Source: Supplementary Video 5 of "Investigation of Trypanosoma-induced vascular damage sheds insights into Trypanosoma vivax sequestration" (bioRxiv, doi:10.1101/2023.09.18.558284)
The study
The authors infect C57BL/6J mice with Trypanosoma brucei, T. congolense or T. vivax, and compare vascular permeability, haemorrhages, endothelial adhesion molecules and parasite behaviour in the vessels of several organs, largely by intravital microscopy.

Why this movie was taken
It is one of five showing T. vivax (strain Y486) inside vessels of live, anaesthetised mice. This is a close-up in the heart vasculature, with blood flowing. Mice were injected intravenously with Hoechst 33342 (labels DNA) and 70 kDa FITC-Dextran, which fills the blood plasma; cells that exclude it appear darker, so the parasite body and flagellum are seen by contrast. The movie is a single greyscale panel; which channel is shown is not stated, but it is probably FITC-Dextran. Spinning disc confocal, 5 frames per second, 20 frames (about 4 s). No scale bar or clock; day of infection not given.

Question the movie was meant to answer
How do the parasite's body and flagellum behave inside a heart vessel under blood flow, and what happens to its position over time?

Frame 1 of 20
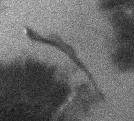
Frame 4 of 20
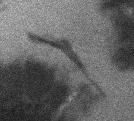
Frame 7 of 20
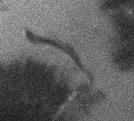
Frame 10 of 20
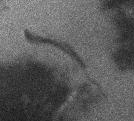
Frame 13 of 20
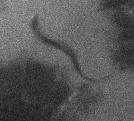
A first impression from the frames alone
The posterior end swings much more widely and apparently more slowly after the flagellum is released. Seen: while the flagellum ends beside the cleft (frames 1-10), the posterior end moves across a narrow range. From frame 11 it swings far from the nearer wall, stays there through frame 13, descends to its closest approach at frames 17-18, then rises again. By eye the later range is two to three times the earlier one. Established: how a flagellum is held at its ends affects its waveform. Inference: losing a constraint at the tip may move the whole cell from small tethered bending to large, slower swings. This is a mechanical sign of tethering that does not rely on seeing contact. A spontaneous change of beat mode or of flow is an alternative.

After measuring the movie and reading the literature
Parasite's rear swings wider after flagellum tip shifts
In one parasite filmed once for 4 seconds in a mouse heart, the rear end swung about three times more widely from the frame in which its flagellum tip was first seen away from its earlier spot, but the cause is untested and the swing did not become slower in speed.

One Trypanosoma vivax cell in a mouse heart is filmed for 20 frames at 5 per second. For ten frames its flagellum's end lies near a small cleft; then it is elsewhere. The first reader thought the opposite, posterior end then swings more widely and more slowly. This is 1 cell and 1 departure. The tests that would settle the cause could not be run: repeat departures (none in 4 other movies), wave direction, and cells whose tips never dwell.

The wider swing is real here. The posterior end covers 8 px vertically in frames 1-10 and 27 px in 11-20, and its direction covers 29 and then 107 degrees. Tissue drifts by at most 0.1 px. The tip's departure, located from brightness at its spot, falls after frame 10; the first large excursion is frame 11, so either could have come first.

The evidence is thin. The increase rests on two excursions, and four of ten later frames stay within the earlier range. Surrogates give p of 0.003-0.005, but post hoc, and the split ranks second of 20 circular shifts. It is not a whole-cell change: movement is no greater at arc 80-96, and lag-1 change in the flagellum region falls. 'Slower' fails as a speed, since the step per frame nearly doubles, although the motion is smoother relative to its amplitude. Five frames per second cannot resolve the 14-29 Hz beat reported for other T. vivax strains.

The cause is untested. Release of a held tip fits the timing. So does a spontaneous change of beating: the front flagellum is then mostly hooked, and in T. brucei base-to-tip beats are slower, often larger and hook-like. A large bend could also have pulled the tip away. Between arc 16 and 56 mean position shifts only 1-3 px, though 4-7 px elsewhere, so the cell was not carried off. Either something else held it or little pushed it: no passing cell shadows mark the flow, though a smooth stream would not show. Tilt (shorter traces in frames 17-20) and light stress (plasma fell 8-9% per second) remain possible.

The paper reports flagellar attachment and lack of displacement, and leaves flagellar dynamics to future work. The nearest work opened shows T. congolense held by its distal flagellum or shifting points. I found no before/after posterior swing at tip departure. It merits a high-speed repeat, no more.

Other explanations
1. Release of a mechanical constraint at the tip widens the swing (first reader): about 30%. FOR: the independently placed changepoint coincides within one frame (1 of 1 event). AGAINST: contact not seen; a large bend pulling the tip away fits equally; flagellum-region change does not increase; body not carried off; not slower in speed.
2. Change of orientation, focus or projection: about 15%. FOR: traced length is 90-98 px in frames 17-20 against 100-115 before; posterior contrast softens after frame 10; single plane. AGAINST: posterior curvature reverses sign between frames 12 and 17, more than tilt alone easily gives.
3. Light stress: about 5%. FOR: plasma signal fell 8-9% per second against -0.8 to +3.3% in other movies' bright and middle classes (exposure and scaling not known to match). AGAINST: bleaching is smooth, the change abrupt.
4. Change of flow: about 5%. No passing cell shadows (largest blurred plasma deviations about 0.06, 0.33 at the parasite; median CV 0.013 vs 0.032 in the brain movie). No flow step is visible, nor positive evidence of the stated flow; a smooth cell-free stream would be invisible here.

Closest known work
NEAREST: PMC9307270 (opened, passages): intravital T. congolense held by distal flagellum, and scored as held by mid-body, posterior, flagellar tip or a shifting point, while body and flagellum move locally. Same: attached cells moving in vessels. Differs: species; no before/after swing in the passages read. What is left as new: posterior amplitude compared across one tip departure, in one T. vivax cell.
PMC3499580 (opened, passages): T. brucei base-to-tip beats slower, often larger, hook-like. Differs: not tip-held cells in vessels.
PMC4752354 (opened): T. vivax beats at 14-29 Hz (other strains), spontaneous reversals, beat frequency unchanged when the tip hits a blood cell. Differs: free swimmers.
PMC6759355 (opened, passages): T. carassii anchors by the posterior end. Differs: opposite end.
PMC11865532 (opened, passages): T. congolense flagellum-endothelium contact, detachment under shear. Differs: no waveform in the passages read.
Listing only: PMC5680276 (head-tethered human sperm), PMC12056559 (simulated pinned filaments).

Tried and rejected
Drift as cause: at most 0.1 px. 'Slower' as a speed: step per frame increased. Whole-cell increase: absent at arc 80-96 and in the flagellum region. Posterior bright spot as an anchor: it moves with the end and recurs in frames 11-13. Bleaching as proof of stagnant plasma: rejected, since the ligated pancreas movies do not bleach. Aliasing as a blanket dismissal: in Videos 2 and 3 lumen changes grow smoothly with lag (25 to 142; 56 to 221), though not in Video 4 (23 to about 50 by lag 3, then flat); in the main movie's early phase lag-1 posterior correlation is only 0.14, so aliasing stays open. Matching control cells in other movies: too small or overlapping.

